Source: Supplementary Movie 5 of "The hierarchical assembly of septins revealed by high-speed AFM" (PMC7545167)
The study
The authors use high-speed atomic force microscopy (HS-AFM) to watch purified budding yeast septins, GTP-binding cytoskeletal proteins, on solid supports in liquid, and test how salt, pH and protein concentration affect what they do there. The basic unit is a rod about 32 nm long made of eight subunits (two each of Cdc3, Cdc10, Cdc11 and Cdc12).

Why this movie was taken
It is one of a set of time-lapse recordings made at two pH values (5.8 or 7.5) and two KCl concentrations (150 or 600 mM). This one is at pH 7.5 and 150 mM KCl. Recombinant wild-type septins, made in bacteria, are added to the fluid cell over mica during imaging, to 60 nM. There are no cells and no fluorescent label: the single panel is a surface height map, in which brighter normally means higher. The printed clock (min:s) runs from 00:00 to 23:15, about 5 s per frame. No scale bar is visible in the first and last frames. The paper does not identify the large bright spots.

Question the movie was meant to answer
In this buffer, how does the mica surface change over time after septins are added, and what size, arrangement and orientation do any structures on it have?

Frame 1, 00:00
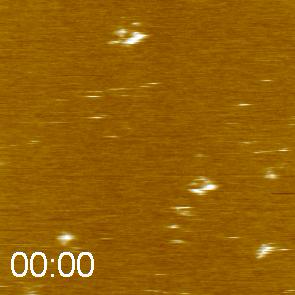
Budding yeast septins are GTP-binding proteins that assemble into a palindromic rod, Cdc11-Cdc12-Cdc3-Cdc10-Cdc10-Cdc3-Cdc12-Cdc11. In cells these rods join through their Cdc11 ends into filaments on the inner face of the plasma membrane at the bud neck, where they form a scaffold and diffusion barrier for division. In solution, end-to-end joining is lost sharply at about 180 mM KCl, and long paired filaments are described below about 100 mM (PMC4653696), so 150 mM should allow joining but lies close to the switch. Here negatively charged mica replaces the membrane, with no lipid or partner proteins, so the experiment asks what the septins' own contacts and their attraction to the surface can build at 150 mM KCl and pH 7.5.

At the start the mica is nearly bare: most of it is flat, with no ordered layer. Scattered short streaks, one or a few scan lines thick, probably come from septin rods or small assemblies so loosely held that they move, or are pushed by the tip, between successive lines. A slanting, broken row of streaks could be a weakly attached filament, or one particle shifting between lines; this frame cannot decide. A few taller, irregular clumps are better anchored, perhaps aggregated protein or contaminants, but their identity is unknown.

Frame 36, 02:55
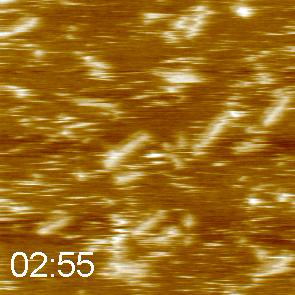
Septins are now landing on the mica, and some begin to stay almost at once. Streaks spread over the field within the first 5 s, so protein reaches the surface quickly, but most of it is still too mobile to be traced from one scan line to the next. A few elongated pieces already hold on: a rising one near the lower edge is seen from 00:05 to 00:15, and a descending one close by is recognisable from 00:25 to 00:55, tilting slightly. A straight piece above centre lasts from 02:25 to 02:30. Early binding is therefore mostly weak and reversible, with rare assemblies kept for tens of seconds. By 02:55 several straight, stiff segments are resolved together, and many lie along roughly the same diagonal, though others do not.

Probably, end-to-end joining through Cdc11, perhaps with lateral pairing, gives each assembly more contacts with the surface, so it lets go less often. Without a scale bar, single rods cannot be told from short filaments or bundles. The shared direction does not follow the scan lines, so it may come from the mica lattice or contact between neighbours, but there is no continuous layer yet.

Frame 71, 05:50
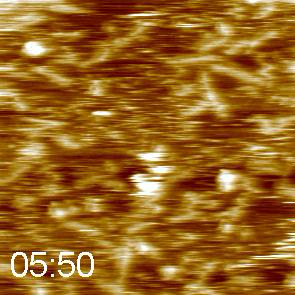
Septins go from scattered pieces to covering most of the mica, and they do so steadily rather than in a burst. Flat, bare-looking patches shrink from about a third of the surface at 02:50 to a quarter by 04:00 and less than a fifth by 04:50. That fits continued landing with slow release; it does not require a sudden cooperative step. By 05:50 straight and gently bent filaments cross or meet at several angles.

Binding strength already varies widely. A straight, shallow filament right of centre is held from 03:15 to about 03:45, turning until it lies nearly along the scan lines; at 03:35 two or three strands seem to lie side by side there, and at 03:45 one. This could be a brief lateral contact, though a strand that moves between lines would look similar. Most other pieces cannot be followed even for 5 s, so the layer is still rearranging or being displaced by the tip.

Longer, thinner filaments at 05:20 and 05:50 fit end-to-end joining through Cdc11, but whether they are single or paired is unresolved. Branch-like meetings are probably overlaps or side contacts, since the rod itself is linear.

The shared diagonal at 02:55 did not last, which weakens the idea that the mica lattice was setting it. Taller clumps remain unidentified; dark patches beside them may be levelling artefacts rather than bare mica.

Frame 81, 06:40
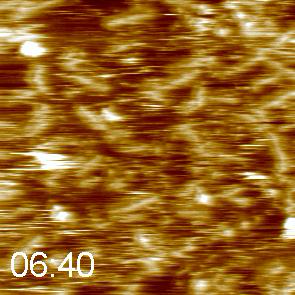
The septin layer stays crowded but does not settle: coverage shows no clear rise, while filaments keep changing place and direction. Stage drift cannot explain this, because the tall clump near the upper left and a smaller one below it return to nearly the same positions as the septins around them rearrange. Other clumps appear, vanish or shift, so the first note's "better anchored" holds only for some of them.

At 06:40 straight or gently bent filaments lie at several angles, with a few neighbours roughly parallel but no common direction. Filaments running across the scan lines are traced continuously, so they must hold still for roughly a second, yet few can be recognised 5–10 s later. Probably their contacts with mica are weak, since salt screens its charge, letting them slide, pivot or exchange with dissolved septins; the tip may push them too. Steady crowding could mean that landing now roughly balances release, or that space is limiting.

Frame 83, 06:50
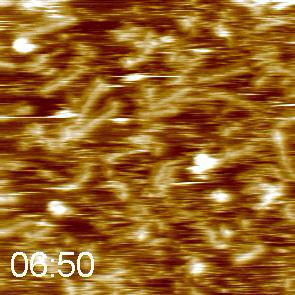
The septin layer keeps exchanging and reorienting, but individual filaments differ in how firmly they are held. A gently bent one near the right edge can be followed, shifting only slightly, across 06:40, 06:45 and 06:50, so some assemblies stay for at least 10 s. It probably has more mica contacts, through length or pairing, or is hemmed in by neighbours. Elsewhere turnover is faster: a hooked filament near the centre at 06:45 is no longer recognisable 5 s later.

By 06:50 several straight filaments left of centre lie along a similar diagonal. Two run side by side with a visible gap and converge at one end, so they are neighbours rather than a tight bundle. Crowding alone could favour such local alignment, as could weak lateral contacts; other filaments still cross or curve, and one frame cannot show that this patch lasts. A tall clump beside this patch at 06:45 has gone by 06:50, consistent with loose attachment or displacement by the tip.

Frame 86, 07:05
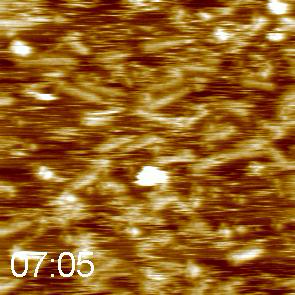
The septin layer keeps remodelling at about the same crowding, and local order now proves short-lived. The aligned patch left of centre at 06:50 had broken up by 06:55. By 07:05 two side-by-side filaments there lie along the opposite diagonal, so that earlier alignment was probably chance packing or weak side contact rather than growth of an ordered domain.

Contacts between filaments can outlast their surroundings. Near the centre, a V-shaped meeting of two filaments keeps its vertex from 06:55 to 07:05 while its arms change in apparent length and shape. The upper arm looks much longer at 07:00, then shorter again, which could be brief end-to-end joining through Cdc11 or just another filament lying in line.

A tall central clump seems to move leftward between 06:50 and 07:00, then stays in place but looks larger at 07:05. The upper-left clump barely shifts, so drift is not the cause; the central one may be sliding, pushed by the tip, or replaced by another.

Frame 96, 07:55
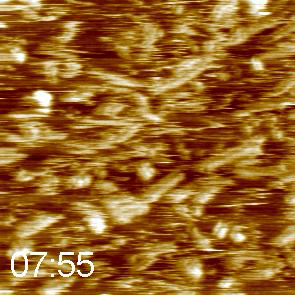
Septin filaments are now lying side by side more often, though these groups still form and come apart within seconds. Several short parallel filaments stack near the centre at 07:30 but are unrecognisable by 07:40. At 07:55 closely spaced pairs or narrow bundles appear at several sites, many along a similar rising diagonal, while others still cross it. Lateral pairing is known for yeast septin filaments in low salt (PMC4653696); here, weak side contacts and crowding probably work together, and this frame alone cannot show that the alignment will last.

Right of centre, a filament with that orientation is seen at nearly the same site from 07:05 to 07:55, sometimes faintly. Either one assembly is held much longer than its neighbours, or the site is refilled by others.

The central clump stays nearly in place but shrinks after 07:20, which fits shedding of loosely held material rather than release of the whole particle. A broad patch below it is new at 07:55; whether it is packed septins or aggregate is unclear.

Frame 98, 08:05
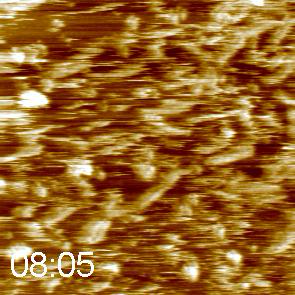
Septin assemblies on the mica now divide into a few that hold their place and many that come apart within seconds. A straight diagonal filament or narrow bundle just below the central clump is recognisable at 07:55, 08:00 and 08:05, changing its tilt slightly. The one right of centre also persists, though its apparent length varies. Seeing both through successive frames favours retention of the same assemblies over chance refilling, probably through extra mica contacts or lateral pairing.

Side-by-side packing remains reversible. The long oblique bundle above centre at 07:55 is thinner at 08:00 and no longer recognisable at 08:05. A stack of parallel filaments left of centre at 08:00 gives way to separate, shallower strands 5 s later. The broad patch below the central clump had already broken up by 08:00, so it was not a growing ordered domain. Release, sliding or tip disturbance could each contribute.

The upper-left surface looks emptier at 08:05, perhaps from local septin loss, but poor tip tracking could also flatten it.

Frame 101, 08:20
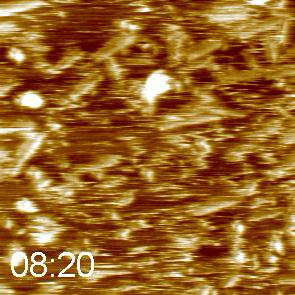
Even the firmly held septin assemblies now let go or reorganise, so their retention was temporary. The diagonal filament below the central clump is still recognisable at 08:10 but not at 08:15. The one right of centre lasts to 08:10, may merge into a longer strand at 08:15, and cannot be identified by 08:20. Extra contacts with mica or a partner filament probably slowed their escape without making it irreversible.

Steep filaments stand out at lower right by 08:15, one perhaps persisting in part at 08:20, when another steep filament or narrow bundle appears at the left edge. They do not displace the prevailing direction: across the field, strands rising to the right still outnumber descending ones by about 1.4 to 1, as they did at 07:55 and 08:05. The slight common orientation therefore survives while its individual filaments leave, though it is far from an ordered array.

A large clump arrives above centre between 08:15 and 08:20, too abruptly for gradual growth there; it probably landed or was dragged in whole. The emptier upper-left area at 08:05 regained strands by 08:10, so it was not lasting septin loss. More streaking at 08:20 could mean looser septins or poorer tip tracking.

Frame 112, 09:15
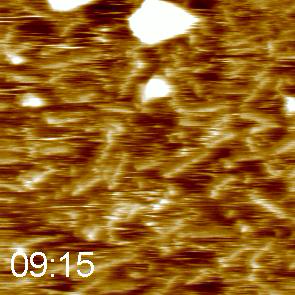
Septin filaments keep exchanging, but by the end of this interval several assemblies are holding still together. Turnover first continues: the steep bundle at the left edge is gone by 08:30, while a shallow strand just below the central clump stays recognisable until about 08:40 and is lost by 08:50. Then a bent filament left of centre, a rising diagonal right of centre and a descending one at lower right all appear at both 09:05 and 09:15, with small changes in shape or angle. Their differing directions argue that retention does not need a common alignment. Crowding, length or pairing may be adding contacts, but two times only 10 s apart do not establish lasting stability, and better tip tracking could help.

A much larger particle enters at the upper left edge at 08:45. At 08:55 it is cut off part-way through the scan as a sliver appears about a third of the field to its right, and by 09:00 a body of similar size sits there, with a smaller one left at the edge. The tip most likely pushed it across, so the septins beneath were probably disturbed; its composition is unknown. The central clump and the two upper-left ones barely move, so drift does not explain this.

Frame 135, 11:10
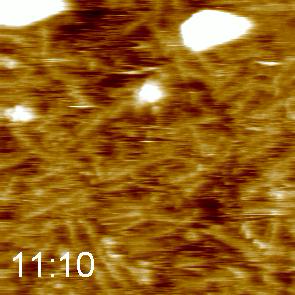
Septins are packing into a fuller, more filamentous layer while still remodelling. Most strands change between sampled times, but a few are retained for more than a minute: the descending filament or bundle at lower right can be followed through most frames from 09:05 to about 10:20, drifting slightly left and changing in length, and is lost or broken up soon after. A long rising strand near the upper right spans 10:10 to 10:30. Following the first through successive frames strengthens the idea that some assemblies had gained extra contacts at 09:15.

By 11:10 thin, closely spaced filaments fill much of the middle and lower field, with a steep parallel group at lower left beside shallower ones. Crowding and weak side contacts probably favour these local groups. Rising strands remain only slightly commoner than descending ones, so common order is weak. Flatter contrast could make coverage look more even.

The large upper particle jumps rightward at 10:55, within a single scan: one scan line separates its old position from its new one, while the central clump stays still. The tip must have pushed it as it passed, so septins around it were probably disturbed too.

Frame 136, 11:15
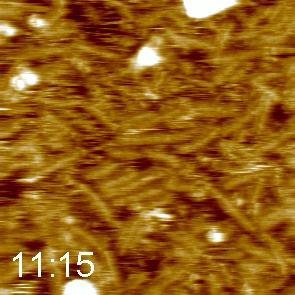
The septin layer stays crowded and looks more clearly filamentous, with probably less rearrangement than the raw change suggests. The central clump, the two left ones and the large upper particle all move up together by a similar amount, so the imaged area shifted. The large upper particle moved with the others, so it appears to have resettled after its earlier jump. The large body at the lower edge probably came into view with the shift.

Allowing for that shift, the descending filament or bundle at lower right and one of the steep strands at lower left plausibly correspond to assemblies already present at 11:10, now longer and clearer. Between them, several short filaments lie closely spaced and nearly parallel. Side contacts and crowding could favour this packing, but the long descending strands run across its direction, so order is still local. End-to-end joining could lengthen the strands, though steadier tip tracking may simply reveal more of them.

A smaller particle beside the lower-right filament has no clear counterpart at 11:10 and may have landed or been dragged there.

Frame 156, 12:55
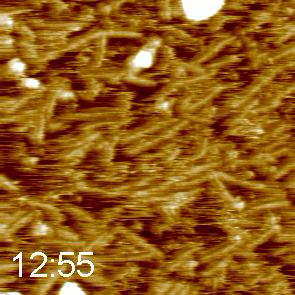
The septin layer keeps exchanging filaments, but side-by-side packing is becoming more widespread. The long descending strand at lower right is still recognisable at 11:30 but lost by 11:50, so any lengthening suggested at 11:15 did not last. By 12:05 many short, closely spaced filaments form small parallel groups near the centre and at lower right; crossing strands are prominent at 12:20 and 12:40. At 12:55 rising diagonals recur from the centre to the upper right, often as neighbours with narrow gaps, while a steep pair near the left clumps and descending strands at lower left keep other directions.

Crowding and lateral contacts probably favour parallel packing, while weak attachment lets groups dissolve and re-form; whether this larger aligned region will last is unknown. The central and largest clumps barely move, so drift does not explain the turnover. The darker gaps at 12:55 might mean septins packing more tightly or leaving locally, but a sharper tip or changed contrast could also produce them.

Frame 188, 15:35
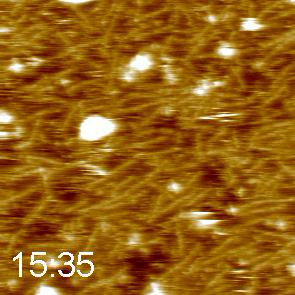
The septins are filling the remaining gaps and building a finer, more continuous filament mesh. The change is gradual: open pockets are still prominent at 13:20, fewer by 13:50 and mostly closed by 14:15. The gaps at 12:55 were therefore not the start of lasting septin loss. By 15:10 long, thin, straight strands cross much of the field. Newly bound septins probably fit between neighbours and join end to end through Cdc11. Tight packing also keeps the tip from reaching between filaments, so thinner strands need not mean bundles split.

Turnover continues underneath: a descending strand right of centre lasts from 12:55 to 13:20 but is lost by 13:50. Rising strands are now nearly twice as common as descending ones over the whole field, so alignment has strengthened, yet shallow and steep strands still cross them and it remains partial.

Tall particles become more numerous. A large one lands just above the centre by 14:45, is cut short part-way through the scan at 14:55 and lies left of centre by 15:00, then creeps a little further left while the upper clump stays put. Landing followed by pushing from the tip fits this better than local growth; flatter relief around it may partly reflect poorer tip tracking.

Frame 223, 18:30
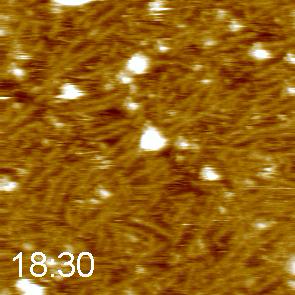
The septins are now packed side by side across nearly the whole surface, turning the mesh into a patchwork of aligned filament groups. The last broad pocket, near the lower edge at 15:35, has closed by 16:05. Narrowly spaced, rising diagonals then dominate: they outnumber descending strands by about 2 to 1 near 16:30, rising to about 3 to 1 at 17:50-18:05. Alignment outlasting individual strands suggests that newcomers are guided by their neighbours: in a full layer, stiff rods fit best in parallel, and lateral contacts probably help. Because one diagonal prevails over the whole field, the mica lattice or the scanning tip may also bias it.

The strands look clearest at 17:50-17:55, when relief sharpens within one frame; that is a tip change, but the preference was already strong before it. Order is still incomplete, with steep, curved filaments at left by 17:30 and descending strands below centre at 18:30. Softer relief from about 18:15 probably reflects a blunter tip rather than lost septins, and may exaggerate the weaker alignment seen then.

The large particle left of centre holds until 18:10. At 18:15 it is reduced to streaks across a few scan lines, and by 18:20 a similar one sits near the centre. The stationary upper clump excludes drift, so the tip probably dragged it, with filaments now covering its former site.

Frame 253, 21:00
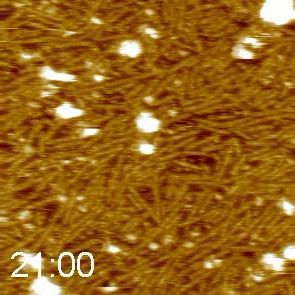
The septin layer is now full, and its filaments begin to hold their places much longer. Thin, closely spaced strands come back into view from 19:25 and stay clear through 21:00; this rapid return after softer relief supports tip changes rather than loss and rebinding of septins. From then on most of the strand pattern repeats from one frame to the next, and part of it is still recognisable a minute later, which was hardly so before. The equally sharp views around 17:50 showed much faster change, so clearer imaging alone does not explain it. Probably each filament is now caged by neighbours and bound along its length, leaving little room to slide or release.

Shallow, rising filaments recur to the right of the central clump at 19:45, 20:35 and 21:00, while steeper and crossing ones recur below it. Crowding also traps misaligned groups: below centre, steep and descending filaments converge in a V that stays at the same site from about 19:25 through 21:00, leaving small wedge-shaped gaps. A darker pocket just right of centre appears at 19:20 and recurs to 21:00 without spreading, perhaps a packing defect.

The central clump shrinks somewhat but stays put until everything shifts upward together by 20:55. A large particle appears at upper right by 20:25, probably landed or dragged in.

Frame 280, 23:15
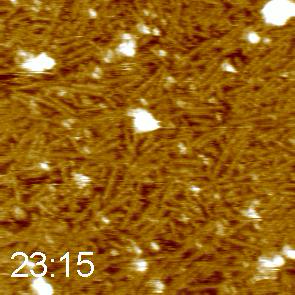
The full septin layer changes slowly at first, then some of its longest-lived features give way together. The V-shaped meeting below centre stays in place until about 22:10 and is lost by 22:20, so this misaligned group was trapped for nearly three minutes, far longer than filaments were held early on. The pocket right of centre stays open until about 22:00 and is largely closed by 22:20, so the suspected packing defect was temporary; filaments probably slid in or new septins bound there. Strands then change faster than around 21:00, though still more slowly than in the open layer.

Left of the central clump, a tall particle shrinks from 21:45 and is gone by 22:30, when descending, parallel filaments stand out near its former site. Similar strands recur there at 22:50 and 23:15, which supports neighbours preserving local direction while individual strands change. Over the whole field the rising preference fades, and in the last 40 s rising and descending strands are about equally common.

The central clump enlarges between 22:40 and 22:50, perhaps by capturing loose material, while the large upper-right particle stays put, excluding drift. Strands look shorter and more broken at 23:15, but a blunter tip could explain that, and part of the lost alignment, as well as filament breakage. The recording ends with a crowded patchwork that is slowed but not frozen; whether it is one layer deep remains unresolved.

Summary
Septin rods can join end to end through Cdc11 and associate side by side, so each added contact should slow an assembly's escape from mica. At 00:00 the surface was nearly bare; by 00:05 streaks from what were probably loosely held septins covered it. Straight segments were resolved together by 02:55, and coverage rose steadily until about 05:00. Until about 08:20, most crowded filaments exchanged, slid or pivoted within seconds, although the tip may have helped remove them. A few were held for tens of seconds from the start (00:25–00:55, 03:15–03:45), and one for over a minute (09:05–10:20), so binding was reversible but very uneven.

Parallel neighbours became widespread by 12:55, and remaining gaps mostly closed by 16:05. Rising strands came to outnumber descending ones by about 3 to 1 near 18:00. After 19:25 the full layer slowed: much of its pattern repeated from frame to frame, and a misaligned V-shaped group stayed in place for nearly three minutes. Small gaps still closed after 22:00, and the common direction faded by 23:15. Crowding and lateral contacts probably first guided, then caged, the filaments.

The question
The movie answers this partly. It shows clearly that mica goes from nearly bare (00:00), through open, crossing filaments (06:50, 08:20), to local parallel packing (12:55) and a nearly continuous layer (16:05 onward) whose filaments exchange more slowly (19:25 onward). Arrangement and orientation are also fairly clear: neighbours lie side by side in patches, with a field-wide preference for rising diagonals that builds from about 07:00, peaks near 18:00 and is lost by 23:15. Steep, shallow and descending strands always remain.

Size is not answered in absolute units. Strands look stiff, straight or gently bent; their typical spacing narrows from roughly one nineteenth of the field width at 12:30–12:55 to about one thirtieth at 17:50 and 19:25–21:35. Without a scale bar I cannot give lengths or widths, or separate single from paired filaments. Layer depth is also unresolved, and one condition cannot show the effect of salt or pH.

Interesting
1. Direction outlasts individual filaments: one diagonal is favoured from about 07:00 to 22:15 while its strands turn over. Neighbours may template newcomers, crowding may align stiff rods, or the mica lattice or scan direction may bias the whole field. Confidence is high for the preference and low for its cause. Rotating the scan and the mica separately, and testing mutants that pair poorly, would separate these.

2. The full layer turns over more slowly after 19:25, when part of the pattern survives a minute. Confidence is moderate, because tip condition also changed, although equally sharp frames near 17:50 changed faster. Washing away free septin, and repeating at lower force, would test caging against firmer binding.

3. The pocket right of centre persisted from 19:20 to about 22:00 and closed within some 20 s, about when the V-shaped group below it was lost. The layer may repair itself by local slips rather than steady filling. Confidence is moderate for closure and low for its mechanism. Following labelled, newly added septins would distinguish new binding from sliding.

4. Strands look broader at 06:50 and 08:20 than at 17:50 or 20:35. Bundles may give way to single filaments, or crowding and tip shape may have changed; the clumps keep their separations from about 08:30 on, so a later change of scan size is unlikely. Confidence is low. Calibrated height and spacing profiles with the same tip, plus electron microscopy of the layer, would test this.

